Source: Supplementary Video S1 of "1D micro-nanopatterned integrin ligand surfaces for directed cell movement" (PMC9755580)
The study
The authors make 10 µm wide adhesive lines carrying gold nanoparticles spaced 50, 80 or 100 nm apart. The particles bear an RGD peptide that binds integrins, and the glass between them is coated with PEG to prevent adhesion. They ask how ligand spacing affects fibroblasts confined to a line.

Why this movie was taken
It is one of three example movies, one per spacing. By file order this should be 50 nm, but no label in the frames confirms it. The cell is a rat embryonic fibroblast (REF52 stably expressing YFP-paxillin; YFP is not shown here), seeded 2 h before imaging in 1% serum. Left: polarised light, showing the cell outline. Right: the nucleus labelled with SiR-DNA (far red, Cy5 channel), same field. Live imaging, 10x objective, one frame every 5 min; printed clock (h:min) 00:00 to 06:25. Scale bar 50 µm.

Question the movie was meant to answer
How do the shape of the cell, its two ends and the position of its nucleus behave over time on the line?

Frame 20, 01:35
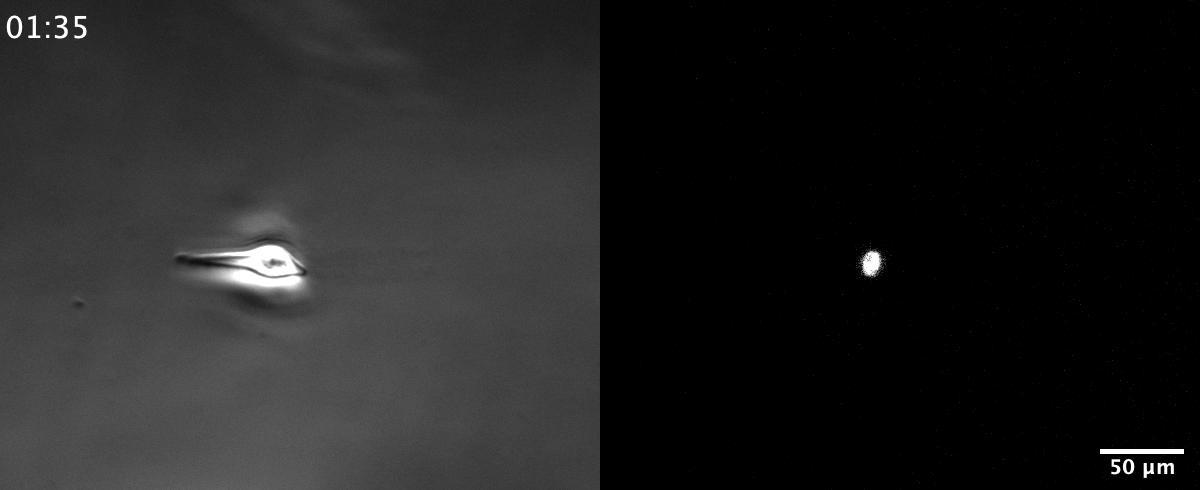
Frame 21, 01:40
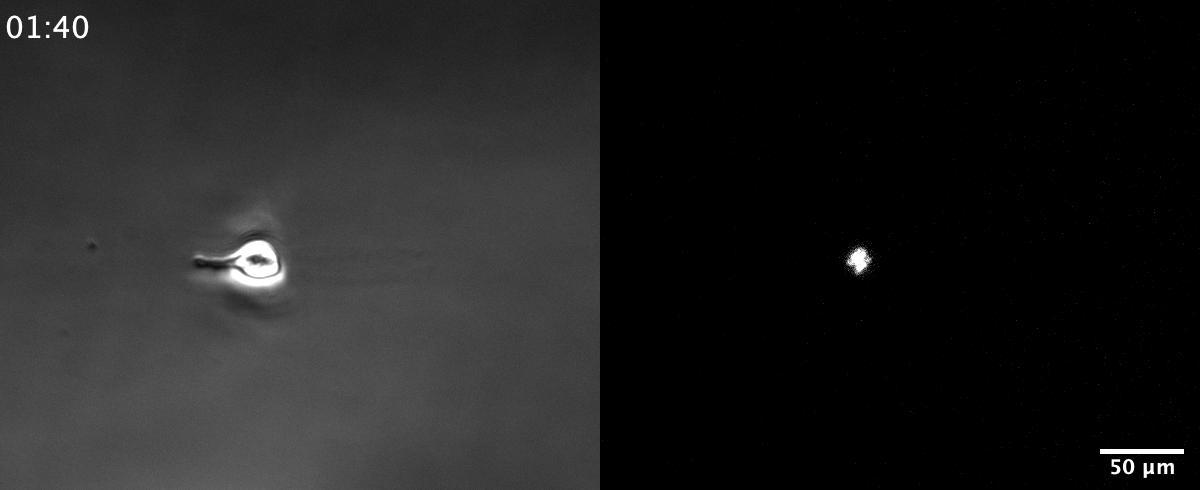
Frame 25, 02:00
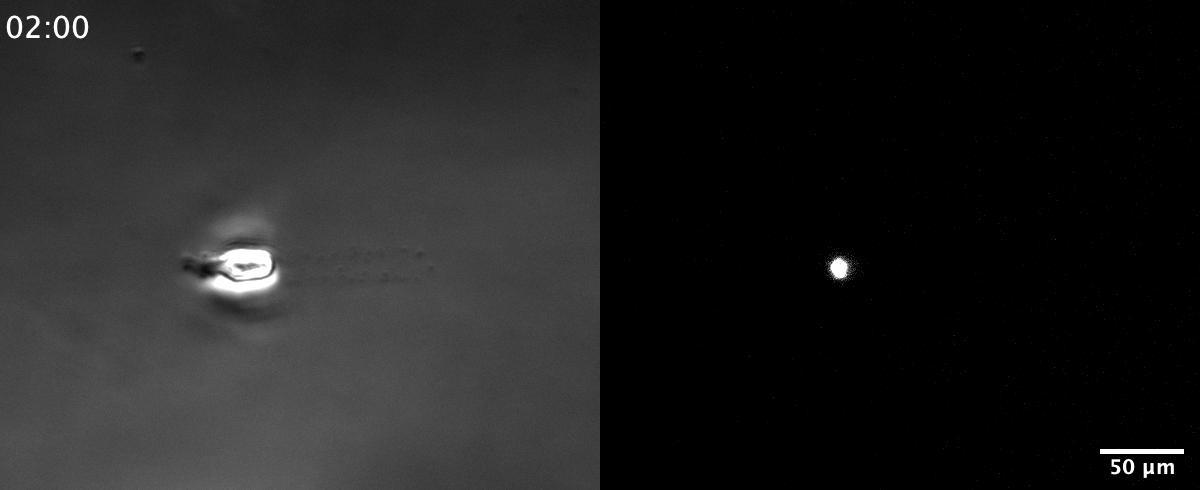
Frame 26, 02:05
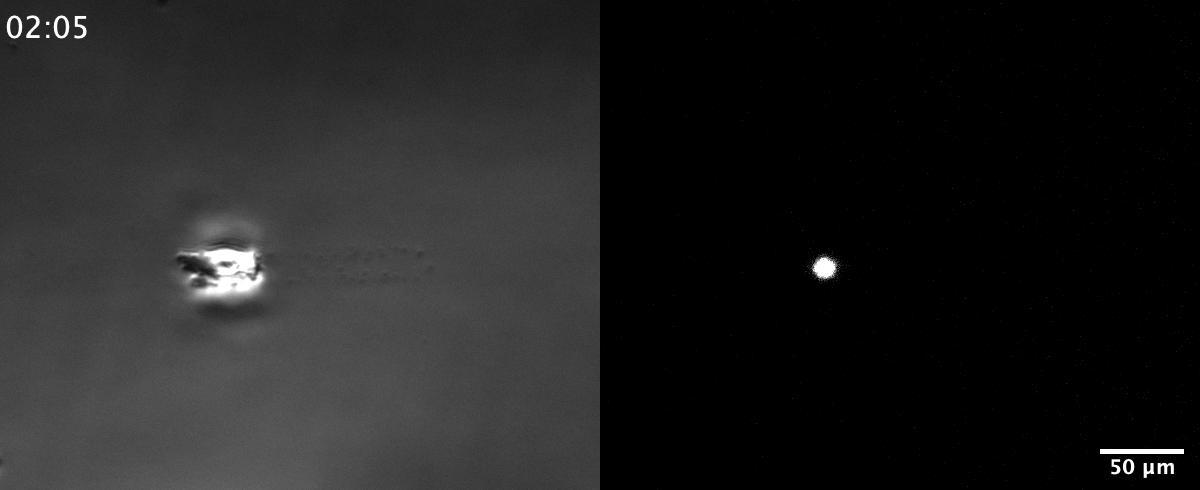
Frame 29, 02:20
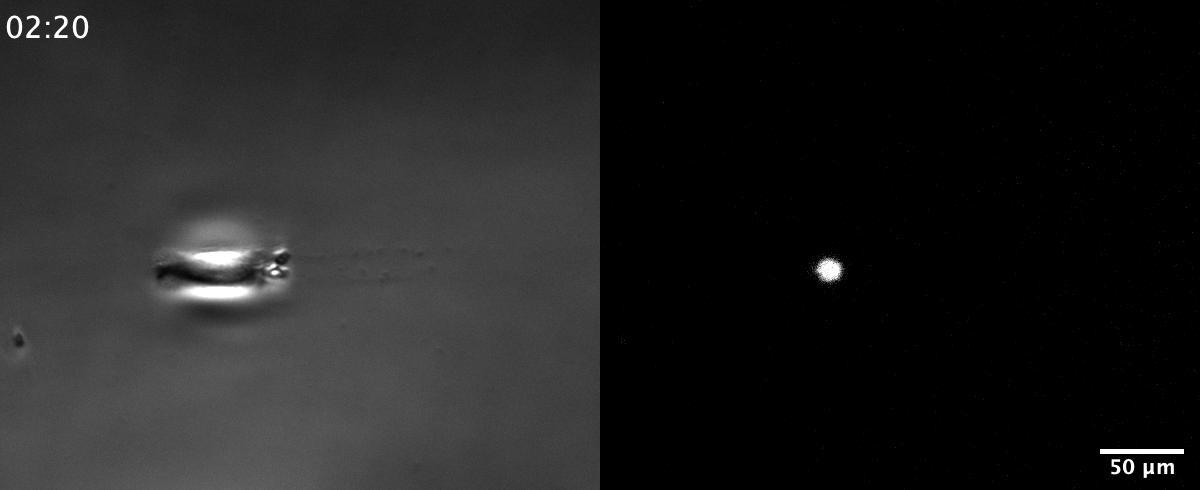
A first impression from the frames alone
The fibroblast rounds, forms a metaphase-like plate and returns to one cell with one nucleus. Seen: between 01:35 and 01:55 SiR-DNA compacts, becomes lobed and forms a bar across the line. From 02:00 a single compact mass widens back into one nucleus, and one unsplit cell re-spreads and persists to 06:25. Established: metaphase is normally followed by two chromatin masses and a furrow, and SiR-DNA under illumination is reported to cause chromatin bridges that block division (PMC10509460, cited in the notes). Inference: mitosis probably ended without segregation, leaving a tetraploid cell. If so, a cell offered as an example of migration on a ligand spacing is instead showing a division failure, possibly caused by the dye. Superimposed sister nuclei remain possible.

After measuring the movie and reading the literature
"Migrating" example cells seem to fail division
In two of the paper's three example movies with a labelled nucleus, a fibroblast said to be pulling in its rear to migrate instead looks like a cell that rounds up for mitosis, lines up its chromosomes, does not visibly separate them, and spreads again as one cell with one nucleus.

The movie is offered as a fibroblast that releases its rear and moves its nucleus. The pixels look like mitosis that does not end in two cells, and this holds in 2 of the 3 cells filmed with a nuclear label. No histone, tubulin, 3D or DNA-content test exists, and there is no dye-free control, so mitosis is inferred from shape and its cause is untested.

In the main movie the cell lies 125-134 µm long with a flat nucleus along the line. In one 5-minute step its right end releases, leaving retraction fibres, and the nucleus jumps 26 µm, shrinks and saturates the display. Chromatin is lobed, then for two frames a smooth bar across the line inside a refractile sphere. The bar then shortens from 16.0 to 12.6 µm as the cell elongates at right angles to it. Both ends bleb, no furrow appears, and one nucleus widens to 210 µm2 in one respreading cell. The reader's observation is confirmed.

Video 2 repeats it: about 75 minutes as a sphere, a bar across the line for 45 minutes, collapse in one interval, respreading with one nucleus. Video 3, the single contrast event, retracts as fast, yet its nucleus stays about 18 µm long along the line.

Some measurements count against mitosis. No prophase is seen in the main movie. In Video 2 the nucleus moves about 43 µm while still elongated along the line, before the bar forms, and had dimmed and shrunk beforehand. The dye signal also rises in Video 3's retraction, so brightening is not diagnostic. Video 2's signal falls 23% at bar collapse, then recovers. I put undivided mitosis at 80% and passive squeezing at 12%. A brief anaphase that re-coalesced cannot be excluded.

The dye is a plausible cause, about 50%. SiR-DNA with far-red light gave severe bridges in 73-88% of mitoses at 500 nM, but only 12-14% with 100 nM at 5-minute imaging (PMC10509460). The paper gives 1:2000; the molar dose is my assumption. Adhesion, low serum or the cell line remain possible.

Figure 3A and 3B print stills matching both cells but read them as rear retraction and nuclear translocation; the schematics stop there. No passage on mitosis or division was found. What is left as new is narrow: two example cells in a migration study probably show a known kind of division failure, each with an unbroken nuclear track. How many of the 150 tracked cells did so is unknown, and the spacing conclusion is not refuted.

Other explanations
R1. Interphase cell detaches and rounds, nucleus passively squeezed (about 12%). For: no prophase in the main movie; Video 2 nucleus moves before it forms a bar; brightening also occurs in Video 3; one nucleus throughout. Against: 45 min bar across the line in Video 2, collapse to a ball at exit, lobed stage; Video 3 shows none of these.
R2. True sister nuclei overlapping in the image (about 7%). For: 10x, 2D, 5 min, clipped. Against: an edge-on bar implies a spindle near the image plane, yet no separation is seen in 2 of 2 cells, nor later while the main nucleus flattens for over 4 h. A brief anaphase that re-coalesced cannot be excluded and is part of the best explanation.
R3. Second daughter lost or out of focus (<3%). Against: no furrow; one object of nuclear size.
R4. Slippage after a checkpoint arrest (included in the best explanation as a mechanism, unlikely): about 25 and 85 min from rounding to bar collapse, short for slippage (established knowledge).
R5. Apoptosis (<2%). Against: decondensation and respreading to the end.
Rival causes of failed division: adhesion or confinement, 1% serum, a REF52 defect (together about 50%). No unlabelled movie exists. PMC6702736 (not opened) links detachment to cytokinesis failure, but with binucleate cells.

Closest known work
Nearest, opened: PMC10509460. SiR-DNA plus 640 nm light causes severe anaphase bridges that obstruct segregation and cytokinesis, with normal mitotic timing. Same: dye, far-red light, failure after a normal-looking plate. Differs: human lines, confocal with histone and tubulin markers; there most centromeres separate, here no separation is resolved; no migration readout. Left as new: only that 2 of 3 example cells in a 1D migration study show such events and are presented as rear retraction.
PMC5962532 (opened): SiR-Hoechst gives a DNA damage response, G2 delay and fewer mitotic entries (which makes two entries in three cells slightly unexpected); mitotic duration unchanged.
PMC7231051 (opened, keywords gave no match): topoisomerase II inhibition; no evidence used.
Not opened: PMC6702736 (adhesion loss and abscission), PMC5528263 (TRACMIT, mitosis on micropatterns), PMC9106588 (adhesion loss at mitotic entry), PMC11062138 (1D lane review).

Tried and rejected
- Dye sum as DNA content: rejected. Clipped, offset to zero, drifts (79k to 67k before; 103k to 150k after, whichever window is used), and rises in the Video 3 retraction too.
- Brightening as a mitosis marker: rejected for the same reason; the bar, its orientation and its collapse are used instead.
- Second nucleus at low threshold: none of nuclear size; small specks untraced.
- Repeated or spliced frames: none found.
- Automatic cell length late in Videos 1 and 2: unreliable, thin ends are missed; only large changes used.
- Literature search for mitosis mistaken for migration on lanes: nothing matching, titles and abstracts only.

